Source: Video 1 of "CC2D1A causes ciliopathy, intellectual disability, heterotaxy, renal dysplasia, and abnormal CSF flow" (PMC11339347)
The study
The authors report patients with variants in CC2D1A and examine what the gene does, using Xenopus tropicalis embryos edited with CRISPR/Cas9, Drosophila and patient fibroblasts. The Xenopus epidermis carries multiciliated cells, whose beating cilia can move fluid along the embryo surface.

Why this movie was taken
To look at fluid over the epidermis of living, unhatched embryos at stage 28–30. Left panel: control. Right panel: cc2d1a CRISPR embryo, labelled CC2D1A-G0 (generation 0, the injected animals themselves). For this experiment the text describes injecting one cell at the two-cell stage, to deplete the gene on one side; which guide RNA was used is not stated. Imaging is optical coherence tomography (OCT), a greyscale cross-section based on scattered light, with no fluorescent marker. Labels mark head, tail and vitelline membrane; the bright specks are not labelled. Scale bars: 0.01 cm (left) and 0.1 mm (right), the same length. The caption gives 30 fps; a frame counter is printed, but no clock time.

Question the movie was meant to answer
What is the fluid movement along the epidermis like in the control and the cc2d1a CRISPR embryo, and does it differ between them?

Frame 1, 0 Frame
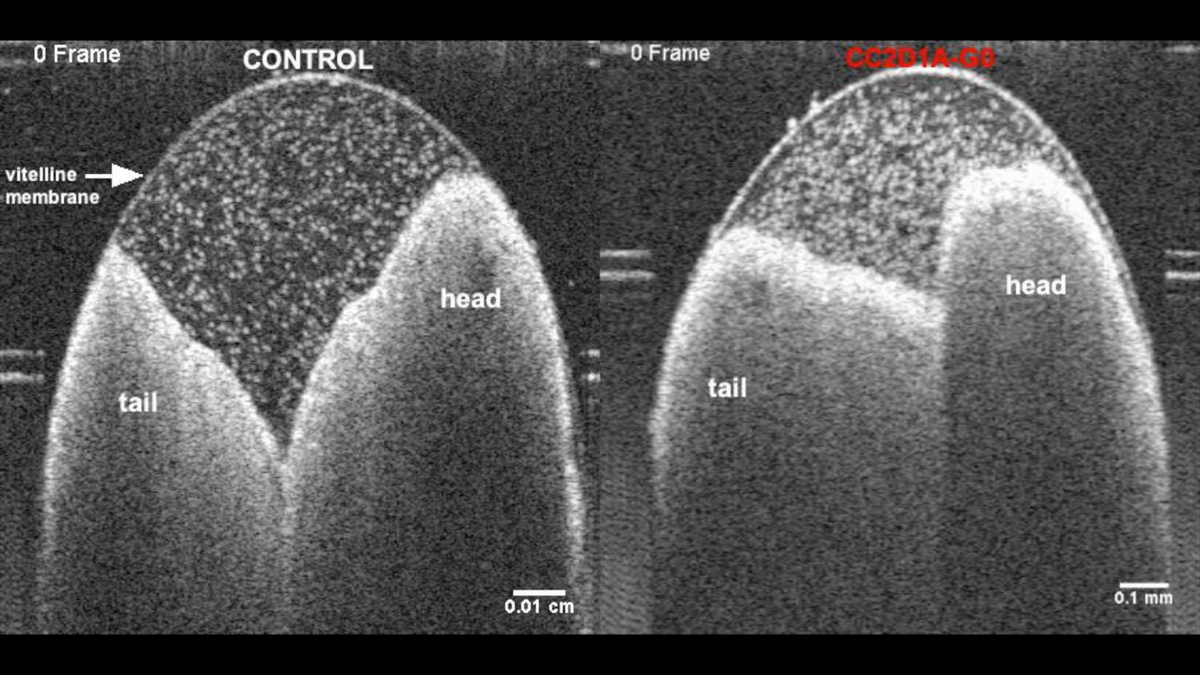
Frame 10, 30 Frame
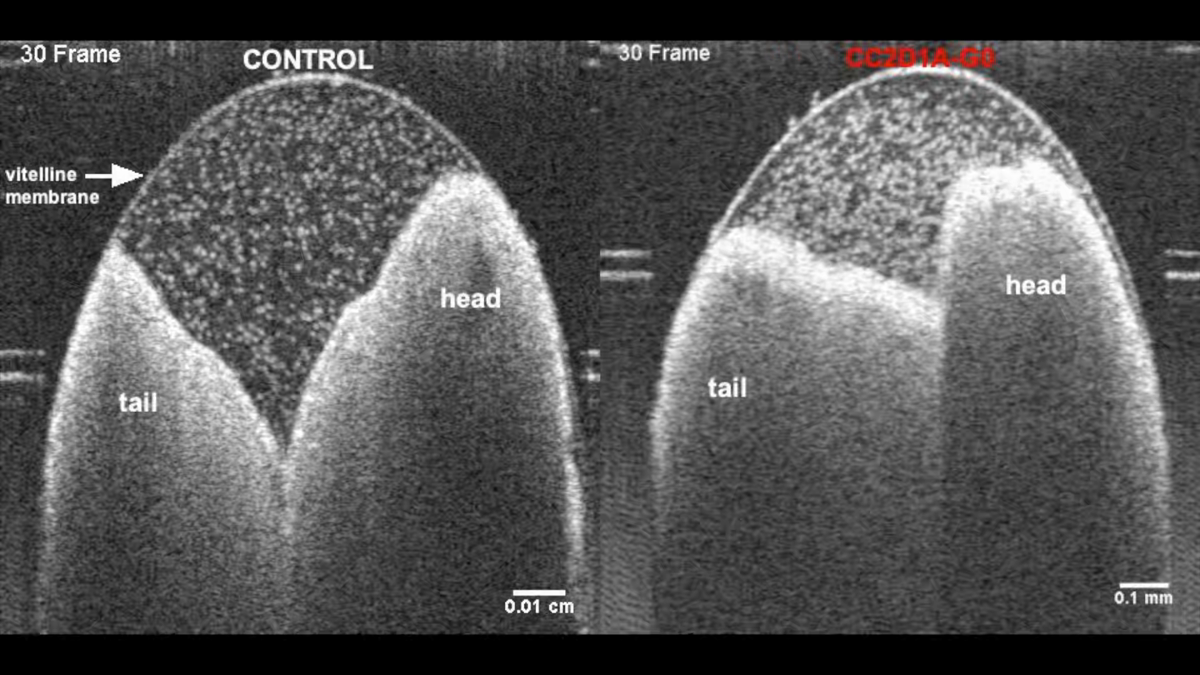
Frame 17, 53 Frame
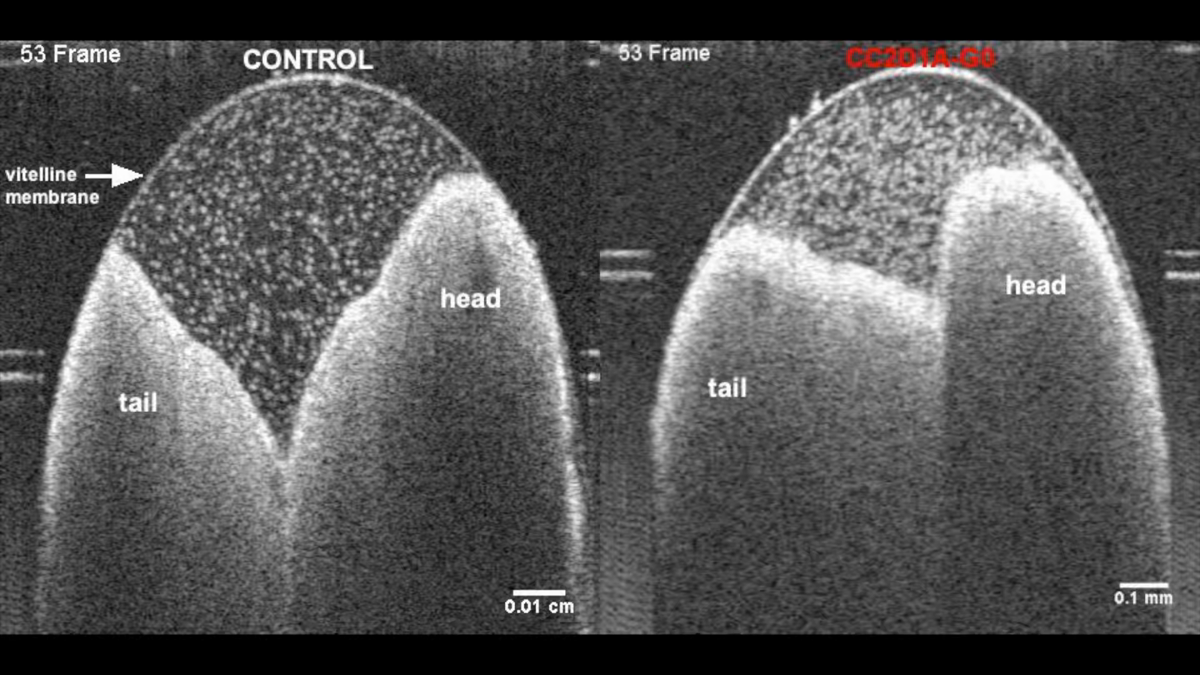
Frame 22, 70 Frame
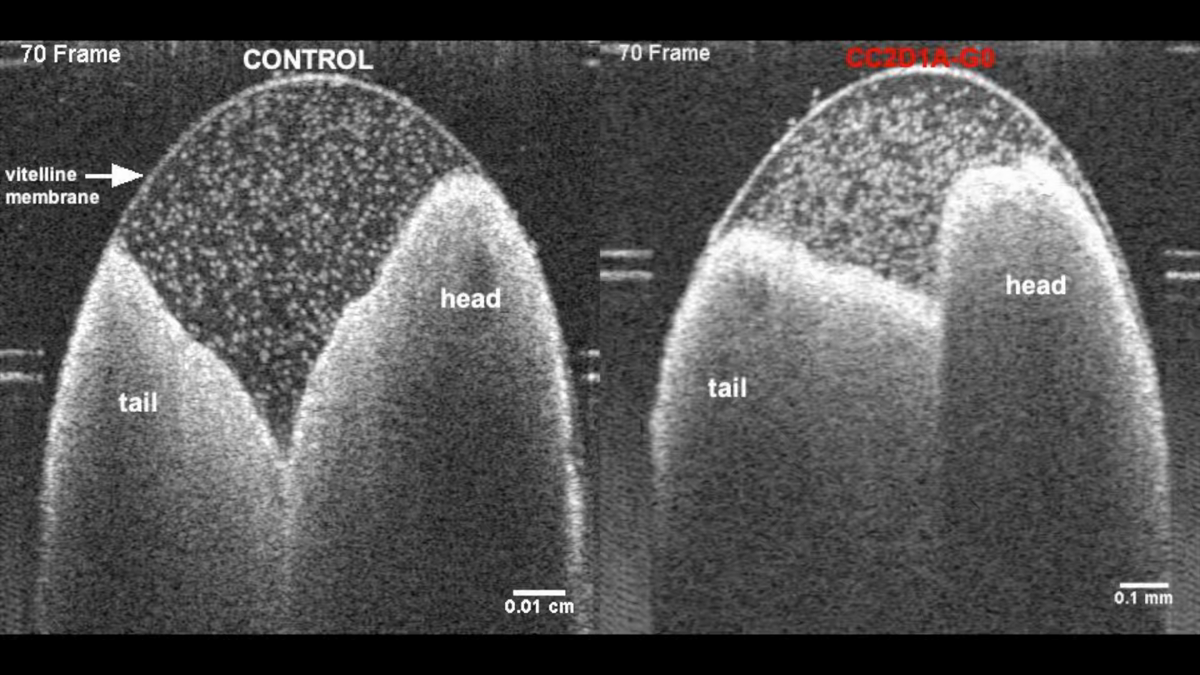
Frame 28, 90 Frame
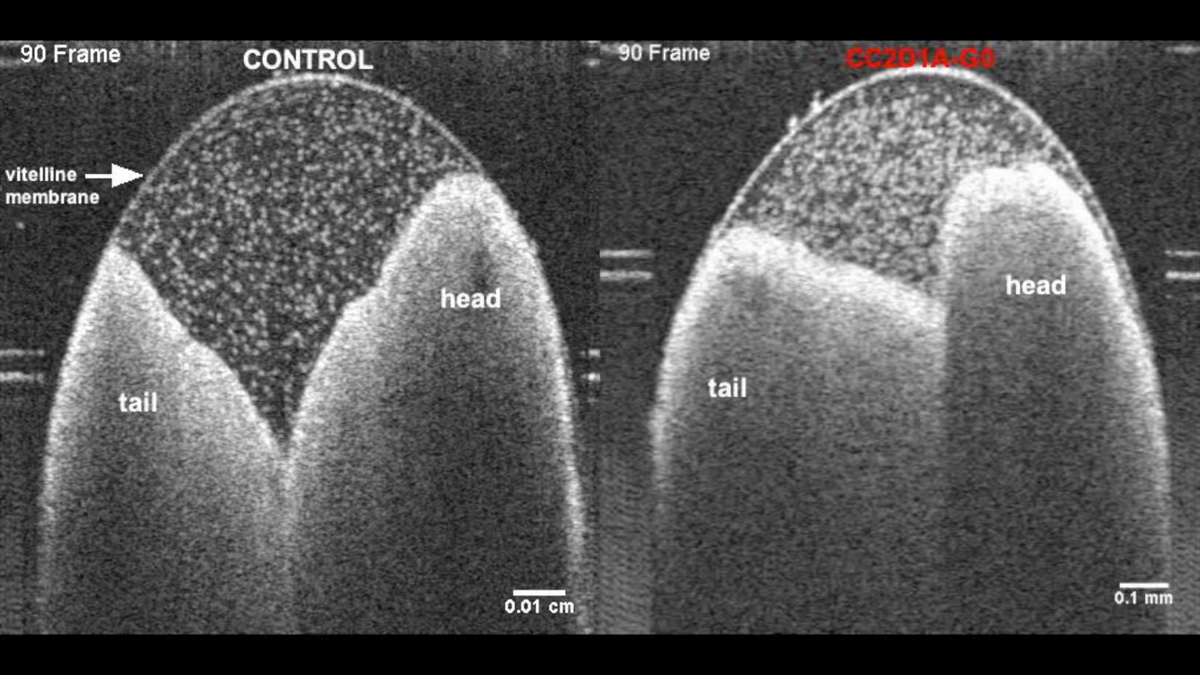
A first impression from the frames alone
Nearly the whole pocket is still although editing was aimed at only one side. Seen: no brisk current anywhere in the section. Background: one cell of two was injected, so about half the skin may be unedited. Established: viscous fluid in a closed pocket is dragged along by any moving wall within a distance similar to the size of the moving region. Inference: working cilia on the other flank should stir at least part of the pocket. Such broad stillness suggests that the section lies well inside the edited side, that both sides are affected, or that the fluid resists flow. It could also reveal a non-local effect of the edited cells, such as a secretion that stiffens shared fluid.

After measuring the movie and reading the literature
Edited frog embryo's fluid is slow, not still
In the one gene-edited frog embryo shown, fluid inside the egg membrane moves roughly 25 to 45 times more slowly than in the one control, yet just over half of the places measured move detectably, in a steady stream beside the tail; why it is so slow although only one side was meant to be edited cannot be told from this movie.

The test this finding most needs cannot be run: nothing shows which flank, tracer or genotype the imaged section has. And the finding's first half came out against it: the pocket is not nearly all still.

What is seen, in one CRISPR and one control embryo: the control fluid circulates fast, median 4.2 px per decoded frame. The CRISPR median is 0.09 and its maximum 0.53, a 24- to 45-fold reduction if both panels play at the same rate. Yet 101 of 180 overlapping windows exceed the tissue floor: 100 of 148 on the tail side and middle, 1 of 32 on the head side. The motion is a steady stream rising from the tail wall and bending toward the tail-side membrane. It repeats in both halves of the movie (r=0.98), is present in 10 of 10 time windows, and reverses when time is reversed at 3 of 3 points. Added drifts as small as 0.05 px per frame are recovered at 3 of 3 quiet sites, so the head-side stillness is a real upper limit. A downward return along the membrane is only weakly supported.

What is not tested is cause. The paper itself reports loss of flow 'on the injected side', so a section facing edited skin is its own reading. The Methods list one-cell and two-cell injection, and the tracer check in Fig 1H concerns st. 46 kidney. Editing was incomplete (Fig S1), and injected-side cells carry few cilia (Fig S4D), so a weak leftover drive is plausible. Against this, ciliated-cell number falls only modestly (Fig S4C), far less than flow, and working cilia on the other flank would be expected to stir more.

Thickened shared fluid remains possible but unsupported. Smooth flow beside the tail argues against a set gel there, and speck density equals the control's. In its favour, head-side specks stay correlated almost like tissue. The pattern is not simply the control slowed (32% versus 7% of windows below a tenth of their maximum), but pocket shapes differ. Viscosity could not be measured. Flux through the section is unbalanced in both panels, so it does not locate the driver. Slow non-ciliary drift is also not excluded.

Nearest opened work: local skin injury makes flow stagnant at the wound while plane-average speed falls about 20% (PMC5678121); distant ciliated cells build ambient flow over frog skin (PMC7616087). Verdict: strong slowing, already reported as loss; residual stream unreported in what I read; the one-sided puzzle stays open.

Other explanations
(1) Slow drift, convection or embryo motion with no cilia working (0.16). For: only a few um/s. Against: tissue is still and flow starts at one stretch of tail wall. Not excluded.
(2) Fluid thickened or stiffened by edited cells (0.07). For: wedge specks stay correlated nearly as long as tissue (0.81 to 0.68 versus 0.89 to 0.71 over 80 frames); ciliated-cell number falls far less than flow; pocket is brighter (147 versus 96 grey; gain and depth confounded). Against: smooth graded flow beside the tail, so no set gel there; speck density equal (5.8 versus 5.6 per 1000 px); the pattern is not simply the control slowed, as 32% of CRISPR windows are below 10% of their own maximum versus 7% of control, though pocket shapes differ and this test is weak. Viscosity was not measurable.
(3) Panels played at different rates (0.05): needs an unstated 25-45-fold factor.
Within the best reading, entrainment by an unedited flank is possible: flux through the section does not close (-35 net of 39 upward), but neither does it in the control (-520 of 608), so it is not diagnostic.

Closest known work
Nearest: PMC11339347 (source, opened in passages): same movie, reports loss of flow. Left as new: a speed map of 1 embryo showing large reduction rather than absence.
PMC5678121 (opened in passages): OCT velocimetry on Xenopus embryo skin. Flow stagnant at a wound while mean speed in those planes falls about 20% (7 embryos); CaCl2 deciliation lowers flow (6 embryos). Same method and local loss; differs in having no editing and flow measured above the animal.
PMC7616087 (opened in passages): Xenopus skin, ambient flow built by distant ciliated cells (U 0.63 mm/s, length 308 um). Same tissue physics; no knockdown or closed pocket.
PMC12919210 (opened in passages): Daw1 depletion in X. tropicalis, no bead flow in 29 of 30 embryos. Same type of loss; other gene and assay.
PMC7731788, PMC6470164 (not opened): OCT of brain fluid flow in Xenopus.
Eight searches returned no study mapping flow under the vitelline membrane after one-sided editing; this is not proof of absence.

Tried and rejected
Lag-1 velocimetry gives small, noisy CRISPR displacements; lags 5-10 were used. Correlation-peak broadening as a viscosity probe: tissue broadens too. Unbalanced flux as sign of an unedited-side driver: control is alike. Time-shuffled null unsuitable; replaced by tissue floor, split halves, time reversal and synthetic drift. Speck density as cause: equal. Ciliated-cell number alone as cause: fall too small. Stiffness inferred from pattern shape: pocket geometries differ, so weak.

